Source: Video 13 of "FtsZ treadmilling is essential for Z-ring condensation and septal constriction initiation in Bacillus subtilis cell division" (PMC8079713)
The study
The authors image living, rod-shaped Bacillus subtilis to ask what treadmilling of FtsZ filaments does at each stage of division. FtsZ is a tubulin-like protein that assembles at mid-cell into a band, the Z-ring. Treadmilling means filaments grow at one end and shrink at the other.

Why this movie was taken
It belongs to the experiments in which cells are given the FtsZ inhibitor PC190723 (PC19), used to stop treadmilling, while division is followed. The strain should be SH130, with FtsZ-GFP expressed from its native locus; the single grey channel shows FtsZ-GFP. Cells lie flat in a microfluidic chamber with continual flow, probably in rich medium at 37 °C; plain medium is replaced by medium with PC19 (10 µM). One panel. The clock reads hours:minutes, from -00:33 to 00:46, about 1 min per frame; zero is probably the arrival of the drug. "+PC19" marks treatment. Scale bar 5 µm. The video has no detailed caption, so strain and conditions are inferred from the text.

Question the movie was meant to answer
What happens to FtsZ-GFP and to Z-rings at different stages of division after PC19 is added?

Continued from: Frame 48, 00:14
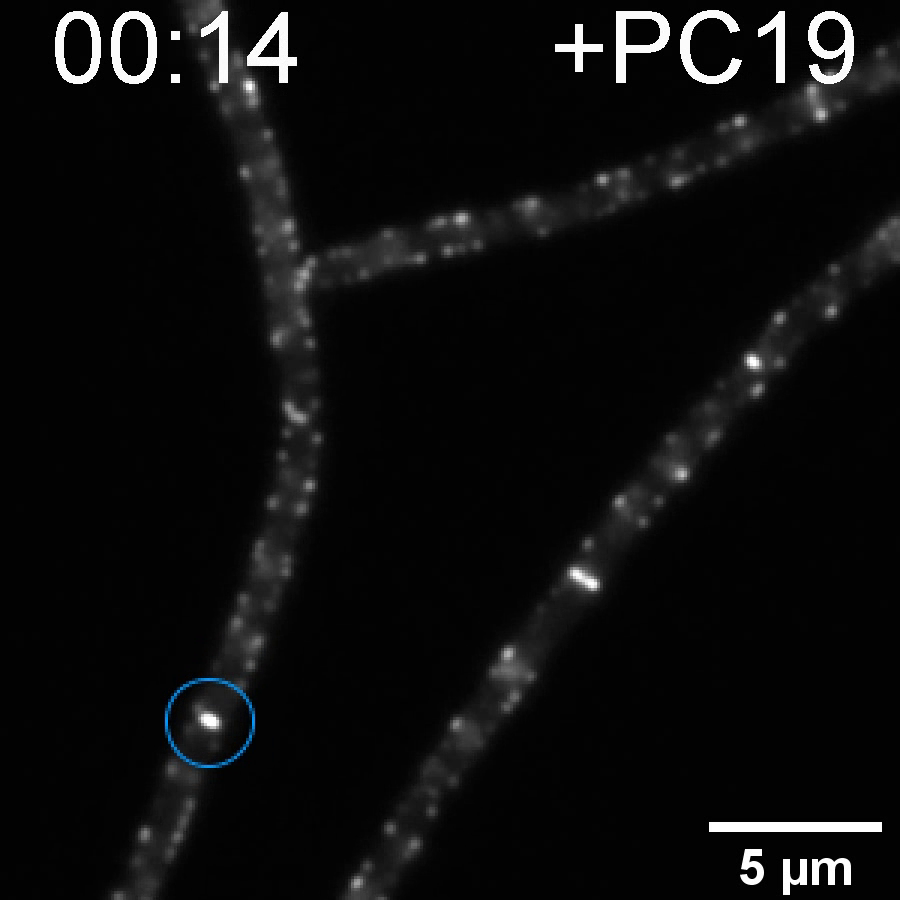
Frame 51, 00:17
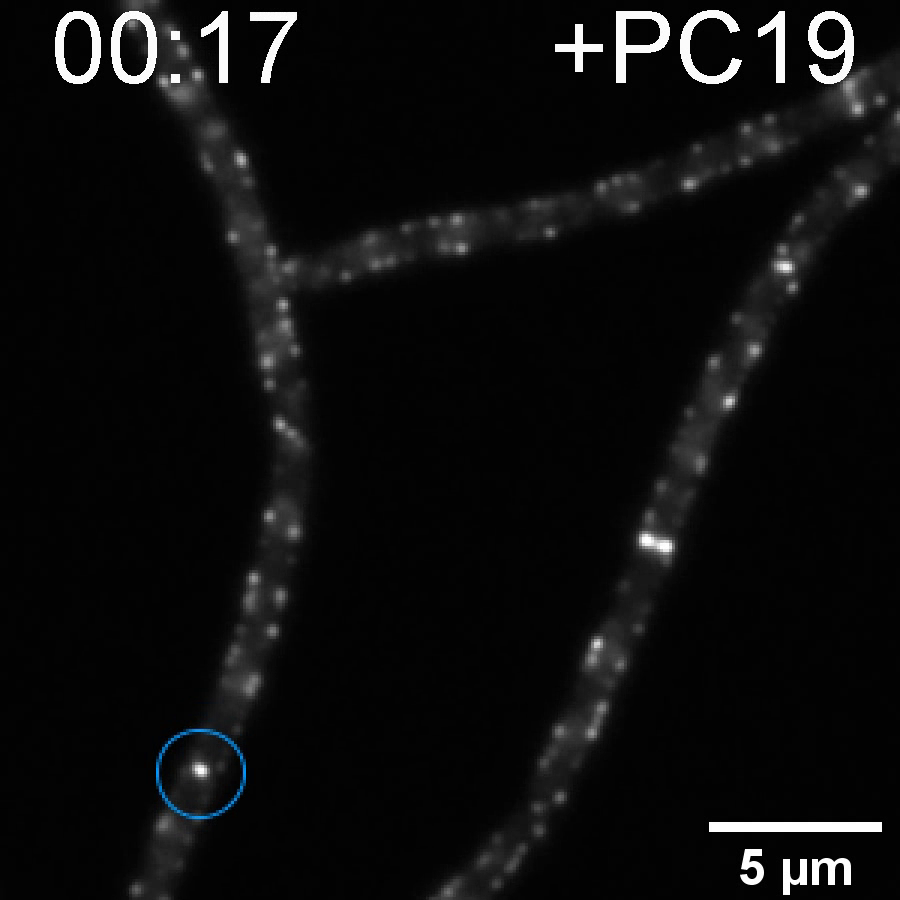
Constriction continues under PC19 in the circled cell. Its ring, already about 0.55 µm across at 00:14 including blur, contracts minute by minute into a round, dimmer focus close to the resolution limit. It is probably shedding FtsZ as the septum nears closure, like the chain's upper ring, though closure itself needs a wall or membrane marker. The upper ring persists as a compact focus of varying brightness.

The chain's lower ring behaves differently: its continuous bar resolves into two bright edge spots, and its overall width varies between about 0.95 and 1.0 µm. That is only slightly below the roughly 1.1 µm it had when the drug arrived, so any constriction is slow. FtsZ may be redistributing around the ring, or a slight tilt may expose its edges.

Cells keep elongating: chain ring spacing grows from about 8.0 to 8.8 µm, yet no ring condenses between. Below the lower ring, FtsZ briefly forms an axial streak that separates into foci, and the neighbouring cell's two-spot band remains untightened, so filaments still associate without organising into a ring.

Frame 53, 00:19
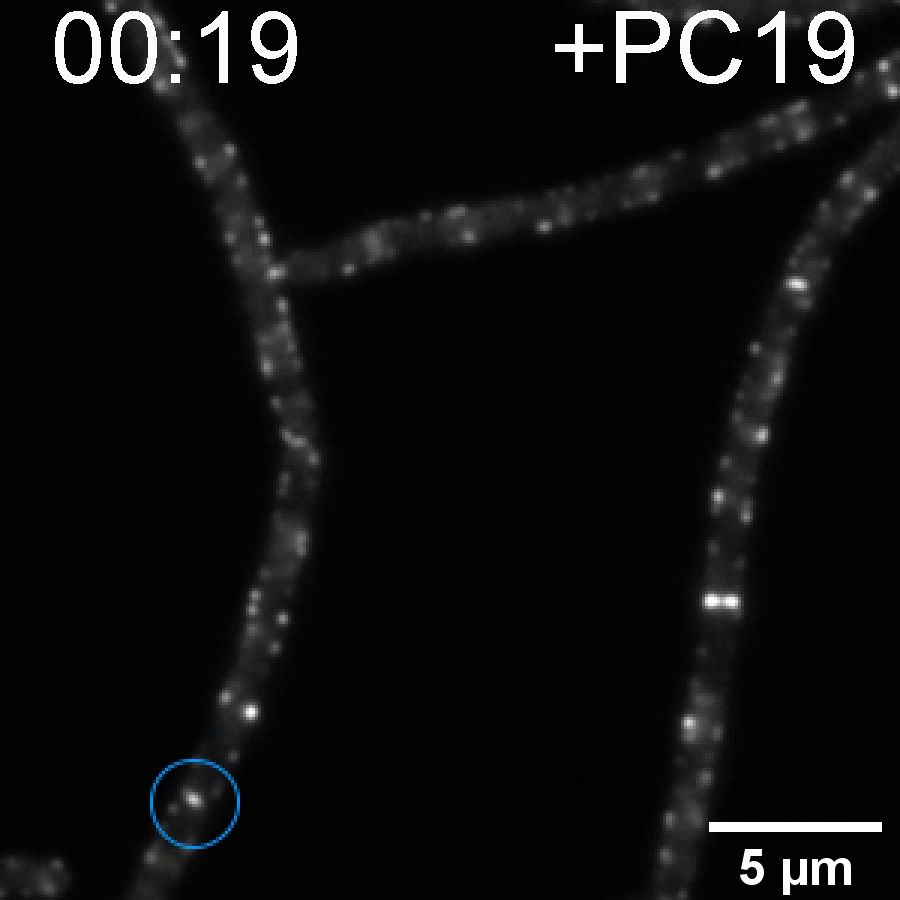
Under PC19 the most constricted sites keep FtsZ as compact foci while the wider ring changes slowly. The circled ring, already a near-resolution-limit focus, stays bright until 00:18, then dims by about a third at 00:19 as faint foci show beside it; one frame cannot separate disassembly around a nearly closed septum from flicker or a slight focus change. The chain's upper ring persists as a compact spot.

The chain's lower ring returns to a continuous bar at 00:18, then to two edge spots at 00:19, so the split is fluctuation or tilt rather than a lasting redistribution. Its width, about 0.92 to 0.95 µm including blur, is now below the roughly 1.1 µm it had at drug arrival, which makes slow narrowing more likely.

Chain ring spacing grows from about 8.8 to 9.4 µm, partly because the bent chain straightens, yet FtsZ between the rings remains scattered. In the circled cell, an oblique streak persists over these minutes, and nearer the ring a patch gives way to one bright edge focus. Filaments probably persist or cluster locally, but without condensing into a ring.

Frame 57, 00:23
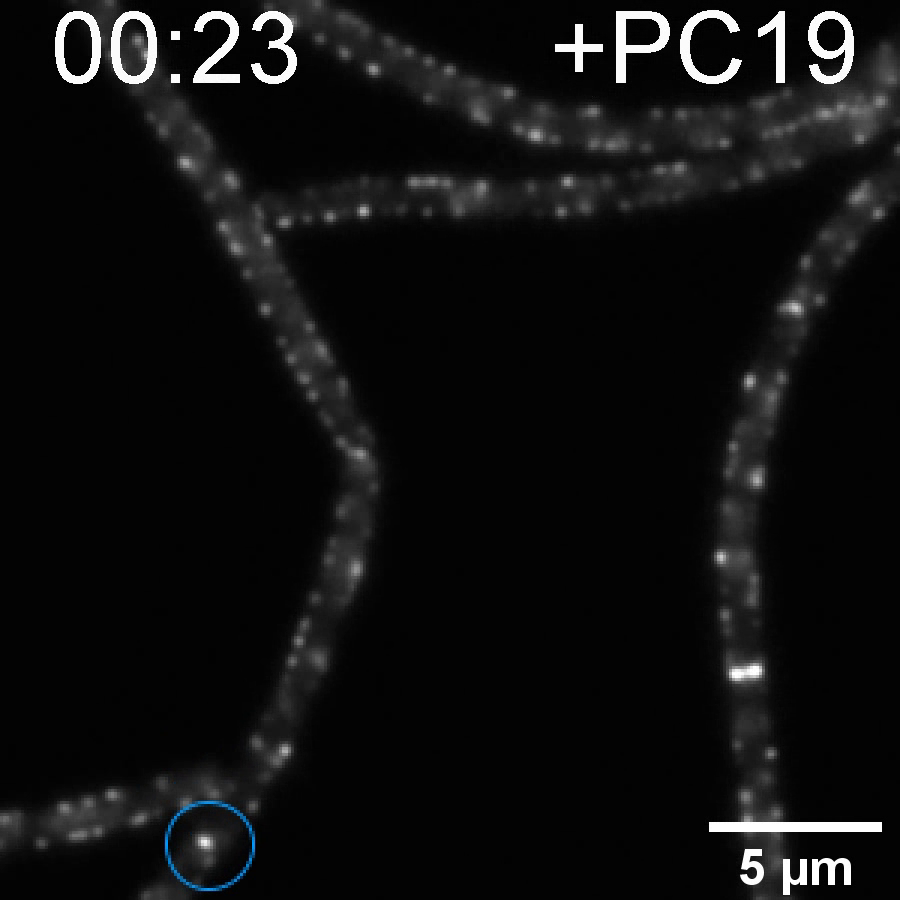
Under PC19, FtsZ stays at the constricted sites for minutes. The circled focus brightens again from 00:20 and remains compact through 00:23, so FtsZ has not left this site. The chain's upper focus is weaker overall, consistent with gradual FtsZ loss. The lower ring keeps two bright edge spots and holds a width of about 0.92 µm including blur. It is narrower than at drug arrival, while the cell beside it is not, so it is probably constricting, but much more slowly than the other two rings did. Perhaps its septal synthesis was only just starting, or sparse, when treadmilling stopped.

The circled cell now bends sharply where the oblique streak lay. The distance from the circled ring to this bend grows from about 10.7 to 12.1 µm, in step with the chain's elongation, so the streak is probably the remnant at the circled ring's neighbour. A kink there suggests a finished septum acting as a hinge, though this needs a wall marker.

Chain ring spacing grows from about 9.4 to 10.6 µm, yet FtsZ between rings remains foci and short edge rows, without condensing.

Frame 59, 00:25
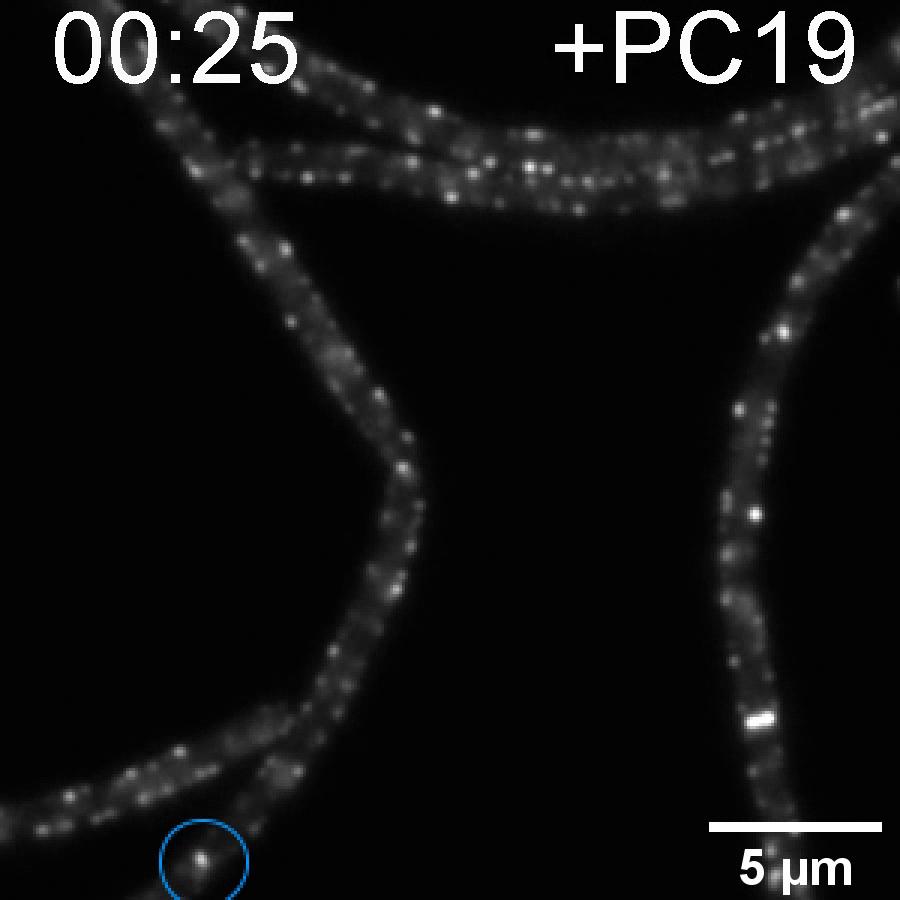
Under PC19, FtsZ still accumulates between the chain's two rings, but as a local spot rather than a ring. One edge focus brightens and stays bright through 00:25, holding the same place, about 47% of the way from the upper ring to the lower, while their spacing grows from about 10.6 to 11.3 µm. It is probably a stalled filament cluster carried passively with the elongating cell, as expected if treadmilling has stopped, though minute sampling cannot show its internal motion. Its position near the middle hints that FtsZ may still favour a central site without spreading around the circumference.

In the neighbouring cell, a patch across the width breaks into separate foci, and a row along one edge disperses, so unanchored clusters remain changeable.

The lower ring returns from two spots to a continuous bar and shortens from about 0.92 to 0.83 µm including blur. This is the clearest sign so far that it is constricting under the drug, slowly and later than the other two rings. The circled focus and the chain's compact upper focus persist; closure cannot be judged. FtsZ also remains at the circled cell's bend, still compatible with a finished septum.

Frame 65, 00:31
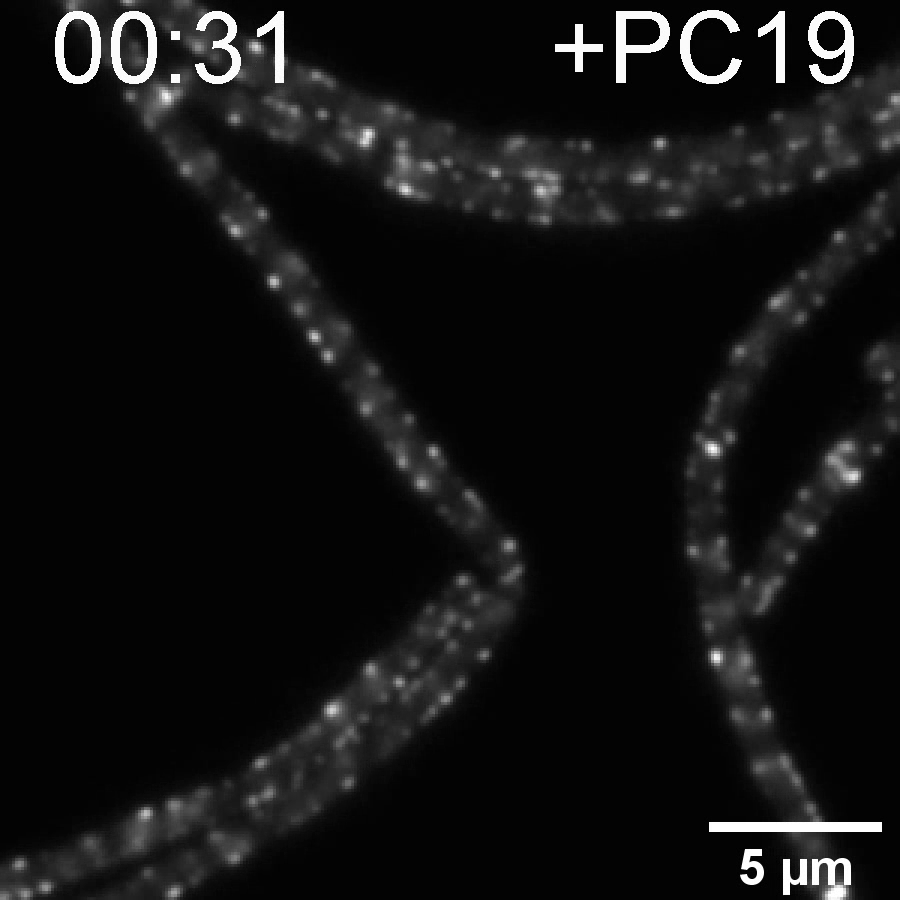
Under PC19, FtsZ still fails to build new rings, although cells have grown enough to need them. Chain ring spacing rises from about 11.3 to 13.3 µm, roughly a 25-minute doubling pace, so blocked division has not visibly slowed elongation. Between those rings, paired foci on opposite cell edges mark several levels, including near the middle, but none condenses into a bar. At that middle level, the bright edge focus dims while the opposite edge brightens from 00:28. This weakens my earlier reading of a single stalled cluster: FtsZ may redistribute within a loose band, or the cell may rotate. The incoming cell and the bundled cells hold bright, irregular patches, probably clustered filaments without ring order.

The chain's upper ring persists as a compact focus. The lower stays a bright bar about 0.83 to 0.86 µm across while it can be measured, until about 00:27, narrower than the cell beside it, as expected for a partly constricted ring. The circled focus is compact at 00:26, then can no longer be followed, so its closure is unresolved. The circled cell's bend sharpens, strengthening the hinge interpretation.

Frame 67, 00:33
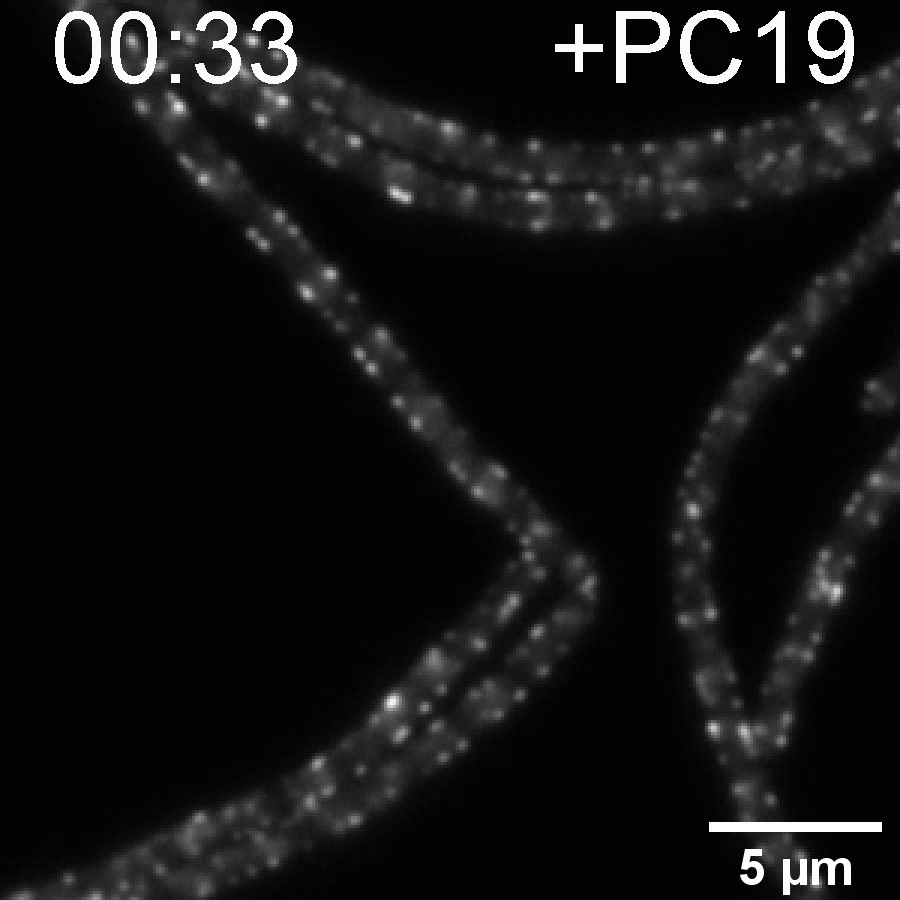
PC19-treated cells keep growing while FtsZ gathers into partial bands that do not mature. Midway along the chain's growing region, the dim edge regains FtsZ by 00:32, leaving paired foci on opposite edges through 00:33 with little signal bridging them. The site moves from about 6.0 to 6.3 µm from the upper ring, in line with the earlier growth rate. This favours a loose circumferential band with shifting FtsZ, although rotation could still contribute. A second edge pair nearer the upper ring also persists, so filaments can share a level along the cell without condensing, probably because treadmilling no longer helps bundle them.

The chain's upper focus stays compact but dims, perhaps through late FtsZ loss; three frames cannot exclude flicker. The lower ring leaves view, so its fate remains unknown.

The incoming cell advances about 3.5 µm while its bright patch stays about 4.8 µm from its tip, so the cell is displaced, by growth farther back or by flow. The patch loosens without becoming a ring.

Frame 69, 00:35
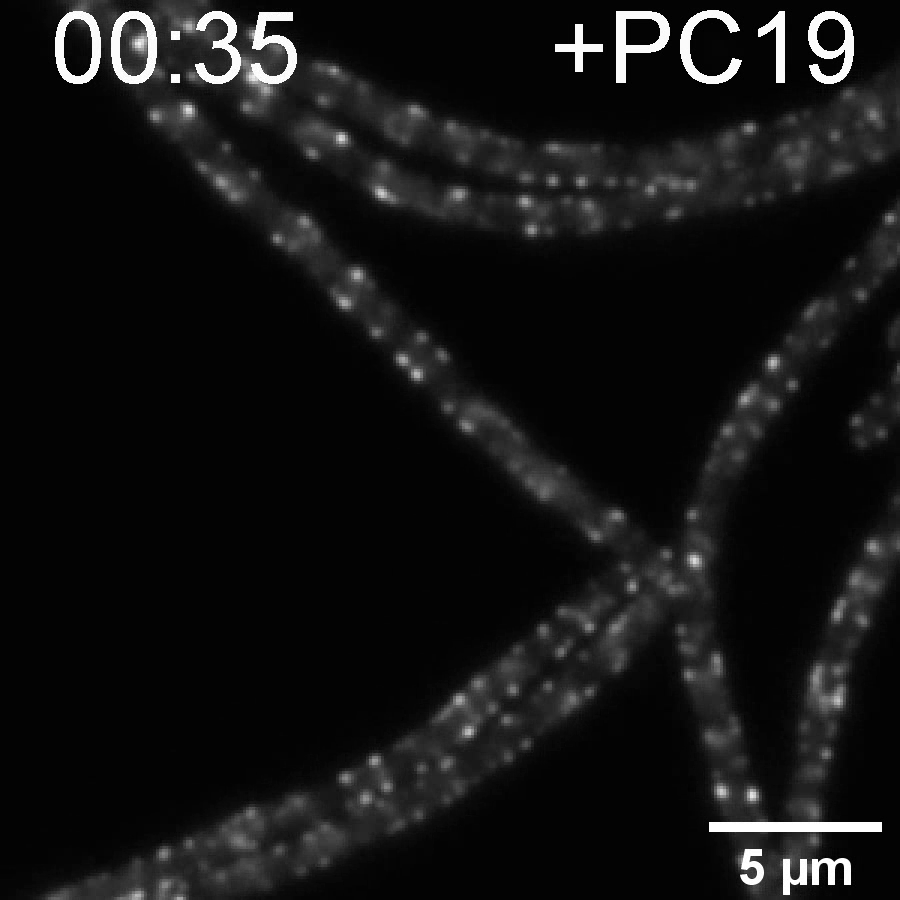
PC19-treated cells keep elongating while FtsZ stays stuck at the partial-band stage. In the chain, the mid-level band still appears as two bright foci on opposite edges with little signal bridging them, and it moves from about 6.4 to 6.8 µm from the upper focus. Growth therefore continues at roughly its earlier pace. The fainter edge pair nearer that focus also persists without filling in. Both bands have now held for several minutes, which makes rotation or chance alignment of foci less likely explanations. FtsZ can probably still gather at one level, but not condense there.

The upper focus partly recovers by 00:35, but the bent cell now touches the chain at this level and may add its own signal, so neither recovery nor lasting FtsZ loss can be claimed.

Other clusters are less stable: a streak along one bundled cell's edge fades within two minutes. The incoming cell's patch moves with the cell by about 3 µm and retains short axial streaks instead of forming a ring. The sharply bent cell's apex advances nearly 3 µm to meet the chain, probably pushed by growth along its arms.

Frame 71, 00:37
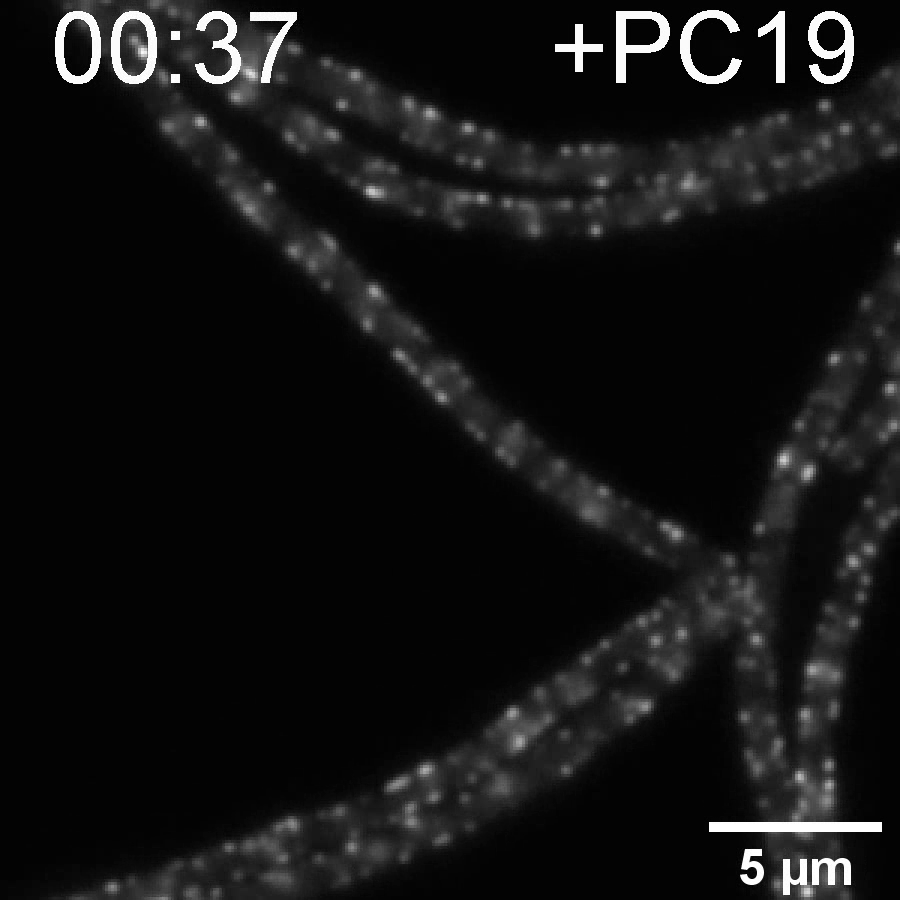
FtsZ keeps gathering at new levels under PC19, but the bands still stall as edge pairs. On the far side of the chain's upper focus from the mid-level band, one edge spot brightens at 00:36 and its opposite by 00:37, with little signal bridging them. The pair stays 5.0 to 5.2 µm from that focus, so this is probably FtsZ accumulating at an existing site, perhaps a future mid-cell, rather than filaments sliding along the cell. The upper focus dims again at 00:36, to roughly half its level of seven minutes earlier. This favours gradual late FtsZ loss, although the touching bent cell makes its signal hard to read.

The incoming cell's large patch separates into edge foci, although overlap with the chain now confuses its shape. About 3.3 µm behind it, a loose patch tightens into an uneven bar across the cell. One frame cannot show whether it will last.

Growth continues: the mid-level band moves to about 7.2 µm from the upper focus. The bent cell's apex advances about 2 µm, displacing the chain, while its upper arm bows, probably because elongating cells are pushing against one another.

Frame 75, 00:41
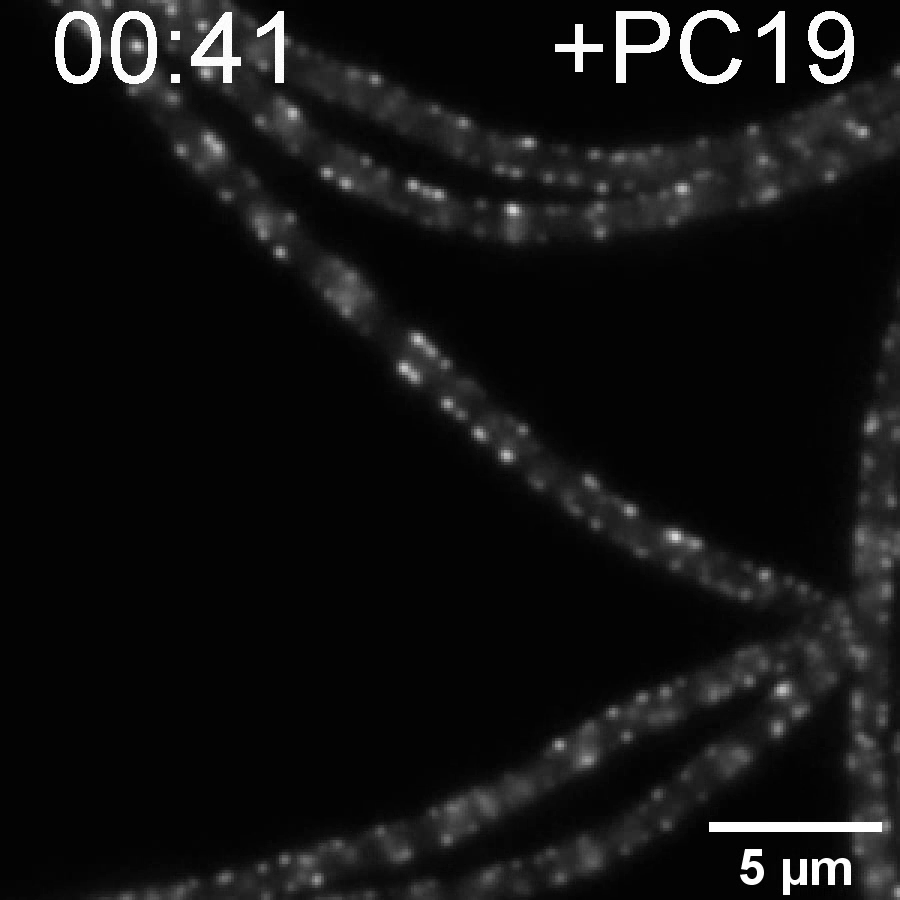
PC19-treated cells can still gather FtsZ across their width, but these assemblies do not become even, lasting rings. Close to the bend, an edge focus gains signal on the opposite side, and by 00:39 FtsZ bridges them in a hook. By 00:41 it has loosened again, so reaching around the circumference is not enough to secure a ring. Farther along that arm, an edge pair brightens into short axial streaks, probably stabilised filaments accumulating or bundling without circumferential order. In the upper bundle, one narrower band persists for four minutes but stays uneven, with one edge brightest.

The far-side pair in the chain holds through 00:40, then softens into a hazy patch, so it is less stable than it appeared. The incoming cell's bar survives to 00:38, after which overlap hides its fate and that of the chain's upper focus.

Growth continues: two sites on the bent cell's arm separate from about 11.0 to 11.9 µm, while its apex pushes roughly 3.5 µm farther against the chain.

